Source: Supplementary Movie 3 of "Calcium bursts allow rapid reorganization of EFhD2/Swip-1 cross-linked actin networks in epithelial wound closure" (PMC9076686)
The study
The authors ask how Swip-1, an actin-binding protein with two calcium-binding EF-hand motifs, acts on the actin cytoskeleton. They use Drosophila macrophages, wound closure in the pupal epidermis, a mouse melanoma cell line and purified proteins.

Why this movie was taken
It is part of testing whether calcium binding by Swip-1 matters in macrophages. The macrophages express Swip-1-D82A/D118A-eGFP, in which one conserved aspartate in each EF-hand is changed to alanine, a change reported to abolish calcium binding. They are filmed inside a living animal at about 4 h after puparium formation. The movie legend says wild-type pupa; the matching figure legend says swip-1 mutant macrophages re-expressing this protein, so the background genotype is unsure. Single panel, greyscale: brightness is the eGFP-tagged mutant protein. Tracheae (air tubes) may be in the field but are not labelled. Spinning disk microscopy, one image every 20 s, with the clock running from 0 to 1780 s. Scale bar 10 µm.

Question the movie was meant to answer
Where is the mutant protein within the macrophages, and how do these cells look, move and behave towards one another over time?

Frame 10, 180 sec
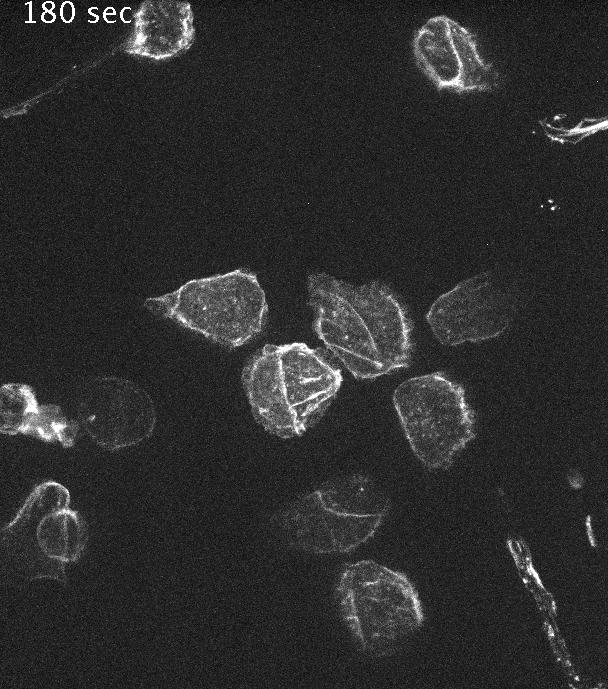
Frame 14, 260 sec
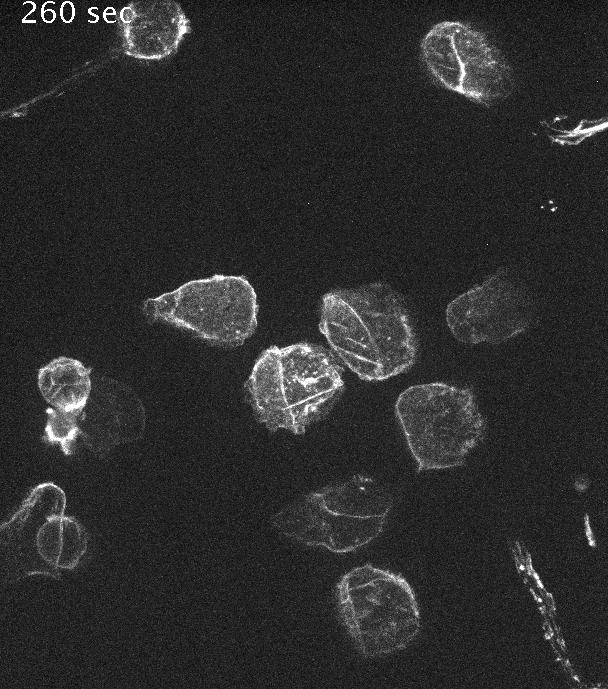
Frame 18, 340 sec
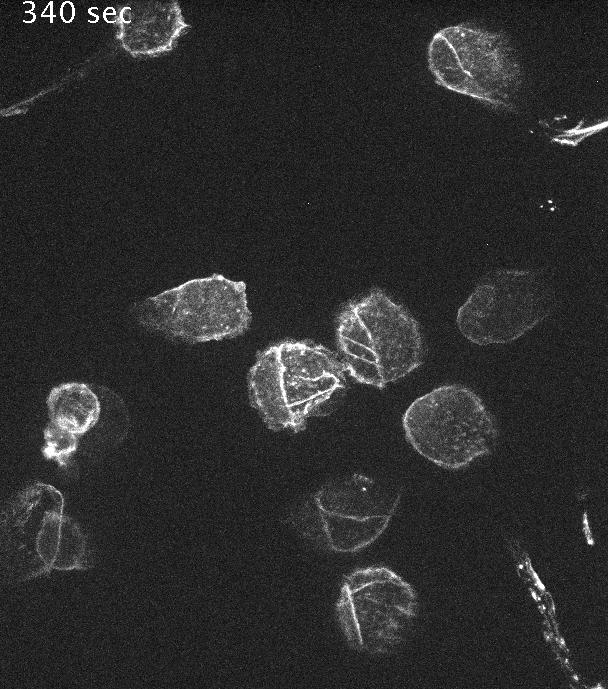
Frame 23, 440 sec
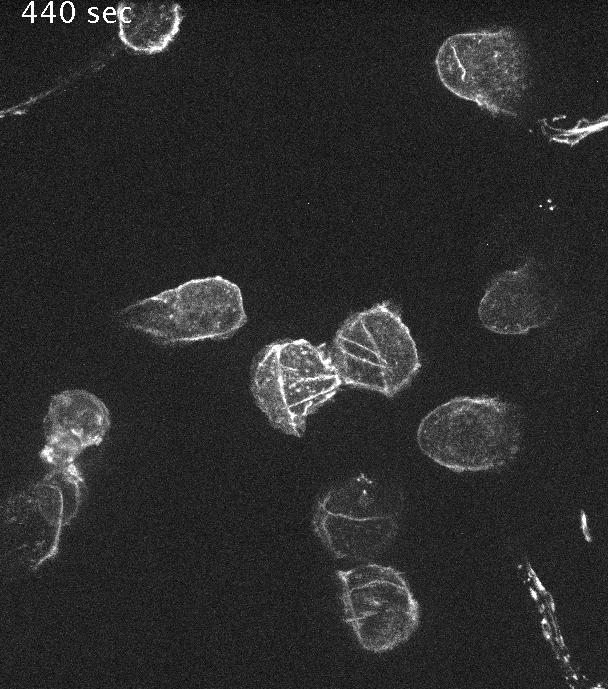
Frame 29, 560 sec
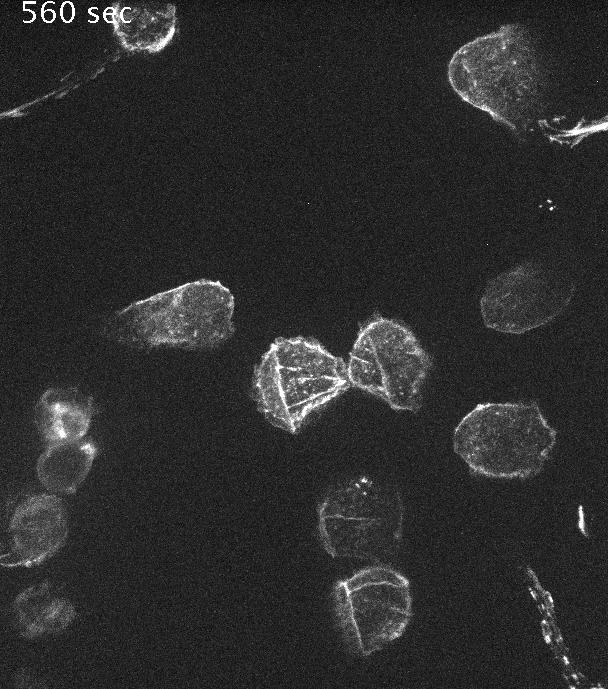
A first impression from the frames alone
Two macrophages repeatedly lose and regain the same point contact instead of repelling. The frames show the pair joined by about 200 s and drawn into a narrow neck by about 560 s. They are bridged only by a faint fringe near 840 s, clearly apart at 1000-1060 s and joined by a bright junction by 1160-1220 s. A narrow cleft opens at 1700-1720 s and is closed again at 1780 s. Rejoining happens at nearly the same place on both cells, and neither body springs away at either opening. Embryonic haemocytes usually separate and repolarise within minutes of a collision (established knowledge). Repeated reunion at one site suggests a hidden tether, an adhesion remnant left on the substrate, or failure to finish repulsion because cross-links that calcium cannot loosen slow the release (all inference). It is a single pair with no control here.

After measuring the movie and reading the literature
Touching pupal macrophages part briefly, then touch again
One pair of fly macrophages carrying a calcium-blind actin-linking protein parted by under a micrometre for about a minute and rejoined once, and one of two watched pairs carrying the normal protein also parted and rejoined, so the mutation is not required.

Not tested: why the cells rejoin, and whether genotype changes how often. One mutant pair cannot answer either.

Two macrophages in a living fly prepupa, carrying Swip-1 altered to stop calcium binding, touch early and are drawn into a bow-tie with a narrow neck. The first reader saw them part and reunite repeatedly and suspected failed repulsion by cross-links that calcium cannot loosen.

One break and one rejoining are real. The brightest path between the cells falls close to background in frames 51-53 and recovers by 55-56. The gap never exceeds 0.92 µm, and the outer edges show no recoil at 20 s sampling. "Repeatedly" is wrong: the fringe at 840 s and the cleft at 1700-1720 s remain bridged. No tether signal is detected in the gap, though a thin actin-poor one could be missed. The lower pair in the same movie gives no secure break and rejoin.

The mutant-specific explanation is not supported. In Movie 1, with normal Swip-1-eGFP in wild type, the upper-left pair parts at frames 57-58 and is joined again at 65-68, when the bridge is about as bright as the left cell's interior. Against this reading, a later recontact of that pair is not separable from background haze, and a second control pair touched, parted and did not return. So 1 of 2 control pairs rejoined: enough to show that the mutation is not required, not enough to show that it has no effect. Movie 2's mutant panel has a pair attached for at least 20 minutes, consistent with the paper's clustering claim, but too small to score rejoining.

The paper already uses this pair. Fig. 2n's four panels match movie frames 21, 31, 41 and 51, and the text says such cells often attach and cluster. The series ends at the opening; the rejoining is neither shown nor described.

In embryos, colliding haemocytes form a transient adhesion and recoil, and weakened contractility lengthens contact; repulsion was not seen on contact with a cell's rear or a static cell. Here the left cell is nearly stationary and the right one spreads away from the contact, so weak repulsion is unsurprising (inference).

Most likely, two slow neighbours lost a weak contact briefly and their edges touched again. This is mostly ordinary. Its use is a caution: contact persistence in this mutant should be counted against normal-protein pairs in the same tissue.

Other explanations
1. Calcium-insensitive cross-links slow release and cause failed repulsion (about 15%). For: the paper reports that D82A/D118A cells often attach and cluster, and that cross-links stay stable in calcium; a long-lived pair in Movie 2's mutant panel; one control pair parted for good. Against: a control pair rejoined. It could lengthen contact or raise rejoining frequency; untested, n = 1 mutant pair.
2. Hidden membrane tether or adhesion remnant (about 10%). For: same tip region, little body movement. Against: no excess signal in the gap. The label marks an actin-associated protein, so a thin actin-poor tether would be missed.
3. Focus or depth change giving an apparent gap (about 5%). For: Methods state maximum projection only for tracking, so this movie's depth handling is unclear. Against: both rims sharp in frames 50-54 and the gap opens and closes smoothly.
4. Display artefact, rejected for the gap. The left cell brightens (mean 126-134 to 155; saturated fraction 0.02-0.03 to 0.08), which may exaggerate later bridging but cannot create a dark gap.

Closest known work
Nearest: PMC9076686 (source; opened): attachment and clusters of D82A/D118A macrophages and the opening of this same pair. Left as new: the rejoining after the last panel of Fig. 2n, and that a normal-protein pair can do it too.
PMC4398973 (opened, passages): colliding embryonic haemocytes form a transient Zyxin-marked adhesion, then recoil for about 20 s after separation; zip and dia mutants stay in contact longer and lose the enhanced retraction. Repulsion was not seen on contact with another cell's rear or with a static cell. Differs: embryo, lamella collisions; rejoining not found in the passages read.
PMC8321020 (opened, passages): post-contact direction of embryonic control and Shot macrophages. Differs: embryo; no point-contact break and rejoin found in passages read.
Other searches gave no closer title; not exhaustive.

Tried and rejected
Watershed segmentation of the pair jumped to a neighbour (frames 8-32) and failed in many later frames; its gaps and centroids were discarded for threshold bridging and fixed seeds. The first background box included passing cells; replaced by a median in a cleaner box. Row-wise minima in a check strayed from the neck and were not used. Movie 1 threshold gaps in frames 59-64 and 82-90 are unreliable because the left cell is dim. My earlier claim of two recontacts in the control pair was withdrawn: only the first passes against the background 99th percentile. Movie 2 panels too small for rejoining.

